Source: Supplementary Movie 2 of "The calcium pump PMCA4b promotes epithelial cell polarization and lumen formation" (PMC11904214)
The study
The authors lower or raise the level of the calcium pump PMCA4b in MCF-7 human breast cancer cells, or express a mutant defective in endocytosis, and examine cell organisation and membrane trafficking.

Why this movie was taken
It is the PMCA4-silenced condition (stable PMCA4-specific shRNA) of a live uptake assay; companion movies show cells expressing GFP-PMCA4b or the GFP-tagged mutant. Cells were given fluorescent wheat germ agglutinin (WGA, red) for 10 min, washed, kept at 37 °C for 20 min, then filmed. WGA binds sugars on cell-surface proteins and can be internalised and carried through endosomes, so red marks labelled plasma membrane and endocytic vesicles. One panel, red channel only; no nuclear marker is mentioned for the live imaging. Spinning disc confocal, 40× water objective, 25 min of filming; printed clock (read as min:s) 00:00 to 24:45, 76 frames, so about 20 s apart. Played at 10 frames per second. Scale bar length not stated.

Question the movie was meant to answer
Where are the WGA-labelled vesicles within these cells, and how do they move or redistribute over time, if at all?

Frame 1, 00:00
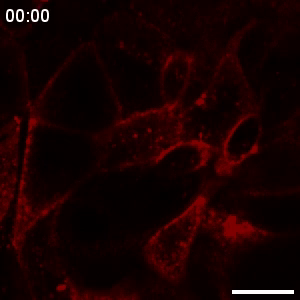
These are MCF-7 breast cancer cells in a crowded sheet, with the calcium pump PMCA4 silenced. PMCA4b normally sits in the plasma membrane and expels calcium, and it is itself taken up by endocytosis, so its loss could alter local calcium signals that influence actin, membrane traffic and cell polarity. WGA binds sialic acid and N-acetylglucosamine on surface glycoproteins. In cells generally, these are internalised into early endosomes, then recycled to the surface or carried by microtubule motors toward perinuclear recycling, Golgi or lysosomal compartments. The assay asks where that cargo goes without the pump.

About 20 min after washing, much of the WGA is still at the surface, tracing cell borders and contacts, while some has already entered as vesicles. In the central cell and the wedge-shaped cell below it, puncta are scattered through the cytoplasm and along the edges, with no obvious single cluster beside a nucleus. Cargo is not dispersed everywhere, though: a large, intense mass already lies just beyond the wedge-shaped cell's narrow tip, and a smaller lumpy aggregate sits in the cell to the right of the central cell. Either could be clustered vesicles or folded membrane. Several large neighbours have nearly empty interiors, so uptake, or the height at which this optical section cuts each cell, varies. The strongly rimmed dark ovals could be small cells, vacuoles or lumen-like spaces. One frame cannot show direction of transport.

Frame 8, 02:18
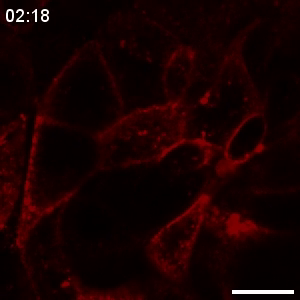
Endosomes in these PMCA4-silenced cells are jostling locally, but the WGA cargo is not yet gathering anywhere. In the central cell, the two brightest puncta, clearly apart at the start, draw together by about 01:40 and end as a short, elongated bright body. They may be endosomes docking or beginning to fuse, as early endosomes commonly do, though without a second marker they could equally be passing at slightly different depths. Other puncta there shift position while remaining dispersed, with no shared inward direction. That fits short, back-and-forth motor-driven runs and confined jiggling better than sustained transport to a perinuclear centre.

The wedge-shaped cell keeps its vesicles scattered, many near its edges, and plasma membranes throughout the sheet stay labelled, so much of the cargo remains at, or is returning to, the surface. The whole sheet slides slightly sideways, and the central cell's far end becomes better defined, probably partly through a small focus change rather than new membrane delivery.

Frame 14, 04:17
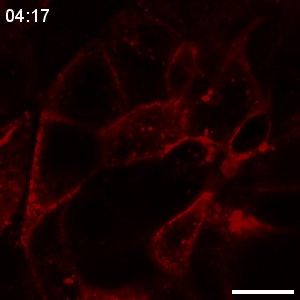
The WGA-carrying endosomes in these PMCA4-silenced cells keep making short, uncoordinated movements, and the cargo stays dispersed in the central and wedge-shaped cells. In the central cell, the two bright puncta lie closest between about 02:58 and 03:18, then part. They are clearly separate by 03:57 and about twice as far apart at 04:17 as at 02:18. This weakens my earlier suggestion of early fusion: two endosomes touching briefly, or passing at slightly different depths, fits better, though fission after contact remains possible. Other puncta in that cell rearrange, some lying near its lower border, without converging on one interior site. At 20 s intervals, individual vesicles cannot all be followed, so fast motor-driven runs could be missed.

The wedge-shaped cell still carries vesicles through its cytoplasm and along its edges, and cell borders remain strongly labelled, consistent with retention or recycling of cargo at the surface. A streak lengthens in the cell across the gap, but the sheet's continued drift brings more of that cell into view, so it is probably a membrane fold being revealed.

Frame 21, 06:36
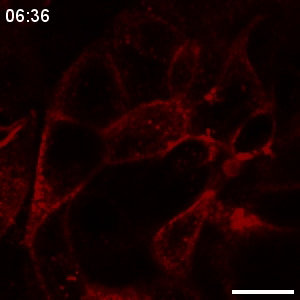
The endosomes in most of these PMCA4-silenced cells are still carrying WGA cargo without gathering it at a common site, but one cell beside the gap is starting to build up label in its narrow corner. From about 05:36 a lumpy patch thickens there, between the gap-facing membrane and the large dark interior, where earlier frames showed little more than converging borders and a few bright spots. Endosomes may be collecting in this pocket, or membrane there may be tilting into the section.

In the central cell, the two bright puncta move apart until about 04:57, then settle at roughly two-thirds of that distance and remain distinct, which further weakens the idea that they fused. Several puncta near this cell's lower edge have faded, leaving a darker area there. That could be local transport, but a nucleus or vacuole coming into the optical section would look the same.

The wedge-shaped cell keeps vesicles inside and along its edges, and borders remain labelled. The cells beside the gap move inward more than twice as far as the wedge-shaped cell, so slow cell movement or shape change adds to the overall drift. Below the dark oval, a rounded body now stands apart from the neighbouring bright membrane, perhaps a bleb or fold seen at a new depth.

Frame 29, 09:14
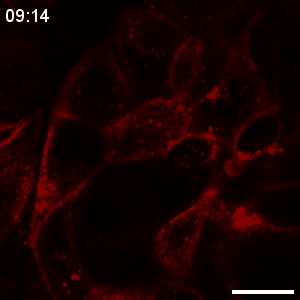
The PMCA4-silenced cells still show no shared route for their WGA cargo, but the local build-up in one cell beside the gap is growing. In its narrow corner, between the gap-facing membrane and the large dark interior (probably its nucleus), the patch that was thickening at 06:36 becomes broad by about 07:35 and persists to 09:14. Endosomes may be collecting in this cytoplasmic pocket, or membrane there may be folding or tilting into the optical section.

A depth change deserves weight, because across the gap a neighbour's diffuse haze gives way to separate puncta around a darker centre, as expected if the section moves from surface membrane into cytoplasm. The central cell's upper edge also becomes patchier, while more puncta show in the domed cell above.

In the central and wedge-shaped cells, vesicles rearrange yet stay dispersed. Borders remain labelled, so much cargo is still at the surface or returning there. The corner patch is a local event, not evidence of sheet-wide polarised traffic; the large mass beyond the wedge-shaped cell's tip was already there at the start and is not growing.

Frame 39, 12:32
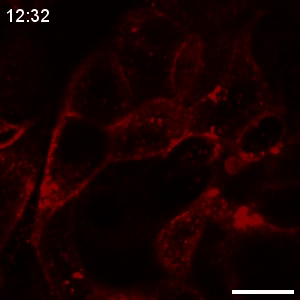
The corner patch in the cell beside the gap is a lasting pool of WGA cargo, not a passing crowd. It moves with its cell as the sheet drifts, stays in the pocket between the gap-facing membrane and the large dark interior, and looks lumpy, like packed vesicles. That makes clustered endosomes, perhaps a recycling or late compartment, somewhat more likely than a membrane fold, though it still touches labelled membrane. It does not clearly grow, so delivery and departure may roughly balance.

Across the gap, the neighbour's label becomes more concentrated along its facing edge, which could be peripheral vesicles or membrane turning into the section.

In the central cell, the two bright puncta approach again from about 11:13, nearly touch at 11:52, and are separate once more at 12:32. A second contact without merging fits endosomes that meet and part, or share a confined region at slightly different depths, better than fusion. That cell's far end blurs, and the dark oval now shows faint puncta inside, both consistent with a slight depth change. The wedge-shaped cell's vesicles still fill its cytoplasm without converging, and surface label persists, so PMCA4-silenced cells still show no common destination.

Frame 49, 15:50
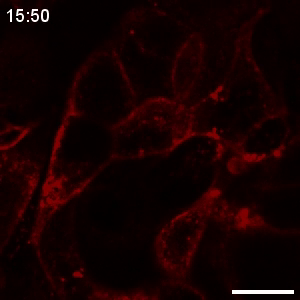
The pool of WGA cargo in the cell beside the gap is spreading and changing texture while staying in place. At 12:32 it was a compact lump. By about 14:51 it is broader and has become a mesh of label around small unlabelled spaces, with puncta reaching toward the large dark interior. This favours endosomes or tubules, perhaps around larger unlabelled organelles, over a simple membrane fold. If the dark interior is the nucleus, the pool is juxtanuclear and could be a recycling, Golgi-associated or late compartment.

At nearly the same time, the intense mass beyond the wedge-shaped cell's tip loses about half its bright area, between 13:51 and 15:50, after holding steady for ten minutes. Its cargo may be dispersing, but a new optical depth is at least as likely: the domed cell's borders sharpen as its interior puncta fade, and the dark oval's rim changes. The gain of the pool could be partly depth too.

In the wedge-shaped cell, label now surrounds a darker centre, probably its nucleus, so some vesicles I described as filling its cytoplasm may have lain above or below that nucleus. The central cell's bright pair is no longer distinct; its remaining puncta lie above and below a darker middle, which may also be a nucleus entering the section. Surface label persists, and these PMCA4-silenced cells still show no coordinated redistribution.

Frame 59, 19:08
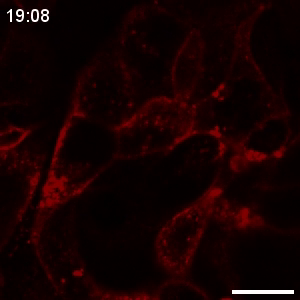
The WGA-labelled vesicles in the domed cell probably come back into view rather than forming anew. Scattered puncta appear in its interior by about 18:09, while its gap-facing outline and its border with the upper neighbour turn diffuse by 19:08. This reverses the earlier change and fits a section passing through vesicle-bearing cytoplasm at another depth better than a burst of uptake. The central cell likewise shows more puncta, several in a loose group above its darker middle and others near its lower border, without a shared target.

The pool in the cell beside the gap is now at its fullest so far and remains anchored between the gap-facing membrane and the large dark interior. Its small unlabelled spaces open, fill and reopen, so its vesicles keep rearranging while the pool as a whole holds or gains cargo, though depth could add to the apparent gain. The mass beyond the wedge-shaped cell's tip stays much reduced. The wedge-shaped cell keeps vesicles around its dark centre, probably the nucleus, without one-sided clustering. Surface label persists, so these PMCA4-silenced cells still show no common destination.

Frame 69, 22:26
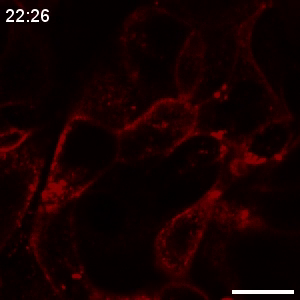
The domed cell is probably being cut close to its upper or lower surface now, rather than taking up more WGA. Its gap-facing outline fades by about 20:47, and the separate puncta over a dark interior give way to a fine, grainy haze, as expected where the section grazes surface membrane and the vesicles just beneath it. The cell below keeps crisp borders, so a change in the domed cell's own height or slope may add to any focus drift.

In the cell to the right of the central cell, a lumpy aggregate resolves into several discrete puncta by about 19:48, and they stay grouped. This fits a cluster of endosomes loosening slightly rather than a membrane fold. The central cell shows fewer puncta and no new gathering site, so some have probably left the section.

The pool beside the gap keeps its place but begins to shrink and divide after about 20:00: a lower lump separates from the main body, and puncta appear beside it. Cargo may be leaving for recycling or degradation, or the pool may be slipping out of the section; borders elsewhere hold their brightness, so bleaching is not the main cause. The wedge-shaped cell's vesicles still surround its dark centre. Surface label persists, so these PMCA4-silenced cells still show no coordinated redistribution.

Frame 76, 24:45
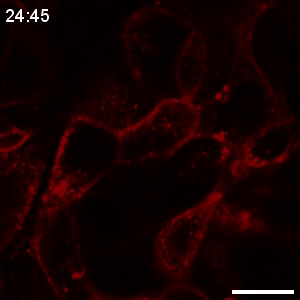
The pool of WGA cargo beside the gap has contracted to a compact core with separate puncta around it. By about 23:45 the broad mass that reached the gap-facing membrane has become a dense core set slightly inward, with puncta around it and toward the large dark interior. Its intense area at 24:45 is about half of its peak near 19:48. That supports clustered endosomes over a membrane fold, with some cargo perhaps packing together and some leaving, though focus could contribute, since this cell's border with the domed cell also sharpens.

The central cell keeps a similar number of puncta, now more clearly separated, with a loose group in its upper part and a few along its lower border. The trio in the cell to its right stays grouped, the mass beyond the wedge-shaped cell's tip has dimmed further, and the wedge-shaped cell's vesicles still surround its dark centre.

Over the whole movie, these PMCA4-silenced cells keep WGA at the surface and in mostly scattered, locally moving vesicles, with clusters in a few cells and no shared destination. One field of one condition cannot show whether pump loss causes this pattern.

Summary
Silencing PMCA4 removes one route by which MCF-7 cells expel calcium, and local calcium can influence actin, endocytosis and vesicle transport. WGA tags surface glycoproteins, so it shows what stays at the membrane and what enters endosomes. At 00:00, about 20 min after washing, cargo outlined cell borders, filled scattered puncta in the central and wedge-shaped cells, and already formed an intense mass beyond the wedge-shaped cell's tip. Puncta moved locally: two bright ones in the central cell met near 03:00, parted by 03:57, nearly touched again at 11:52 and parted again, so lasting fusion is unlikely at those contacts. From about 05:36, the cell beside the gap built up a pool next to its large dark interior, probably the nucleus. The pool was broad by 07:35, meshlike by 14:51, fullest around 18:00 to 20:00, and had contracted to a core with about half that intense area by 24:45. The mass beyond the wedge-shaped cell's tip halved between 13:51 and 15:50, while sharpened borders suggested a depth change. Other apparent gains and losses, especially in the domed cell from 19:08, probably also reflect depth. The cells beside the gap shifted inward much farther than the wedge-shaped cell, so the sheet deformed as well as drifting. Surface label persisted throughout, so cargo was retained there, recycled, or both.

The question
The movie answers this partly. WGA vesicles are mostly dispersed through the cytoplasm or near cell edges (00:00, 04:17), and in the wedge-shaped cell they surround a dark centre, probably the nucleus (19:08, 24:45). They rearrange locally, without a sheet-wide move to one site. There are exceptions: the pool beside the gap, the mass beyond the wedge-shaped cell's tip, and the small aggregate right of the central cell that becomes a trio of puncta.

The companion movies, with the same clock and image size, differ. In the GFP-PMCA4b cells, most WGA lies in a few compact clusters, largely where cells meet, and these condense: the brightest 2% of the field holds about 24% of the label at the start and 33% at the end, with 35 to 51 local bright spots. In the silenced cells that share stays at 13 to 14%, with about 190 to 220 spots, some of them beaded membrane. The endocytosis mutant shows large clusters in some cells over a diffuse background, with the share near 12 to 14%. So the dispersed pattern fits a role for PMCA4b in gathering cargo, but this is one field per condition, cut at unknown heights and displayed at different scales. Twenty-second intervals, drift and the lack of a nuclear marker also prevent reliable tracks or proof of perinuclear position.

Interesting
First, one cell gained a lasting pool while most neighbours did not (06:36 to 24:45). It could be a recycling, Golgi-associated or late compartment, or reflect uneven silencing. In uninfected fibroblasts, a 60 min WGA pulse and 30 min chase leaves mostly perinuclear vesicles (PMC11430300), so such a pool need not be unusual. I am fairly confident of the pool, not its identity or how much of its growth is depth. Rab11, GM130 and LAMP1 markers with PMCA4 staining would test this.

Second, the contrast with the GFP-PMCA4b movie may reflect added pump as much as lost pump, because oestrogen-receptor-positive breast cancer lines, including MCF-7, have low PMCA4b to begin with (PMC6199715). Confidence in the visible difference is moderate, in its cause low. Parental and scrambled-shRNA cells, imaged as Z-stacks with nuclear and volume markers, would separate these and would also show whether the nearly empty large cells are simply cut through their nuclei.

Third, the rounded body below the dark oval looks ring-like at 12:32 and curved at 24:45, while the oval's upper rim dims and its lower edge turns lumpy. It could be a bleb, a large vacuole or part of a remodelling lumen; confidence is low to moderate. Three-dimensional imaging with actin, ZO-1 and podocalyxin, plus a fluid-phase dextran, would help distinguish them.

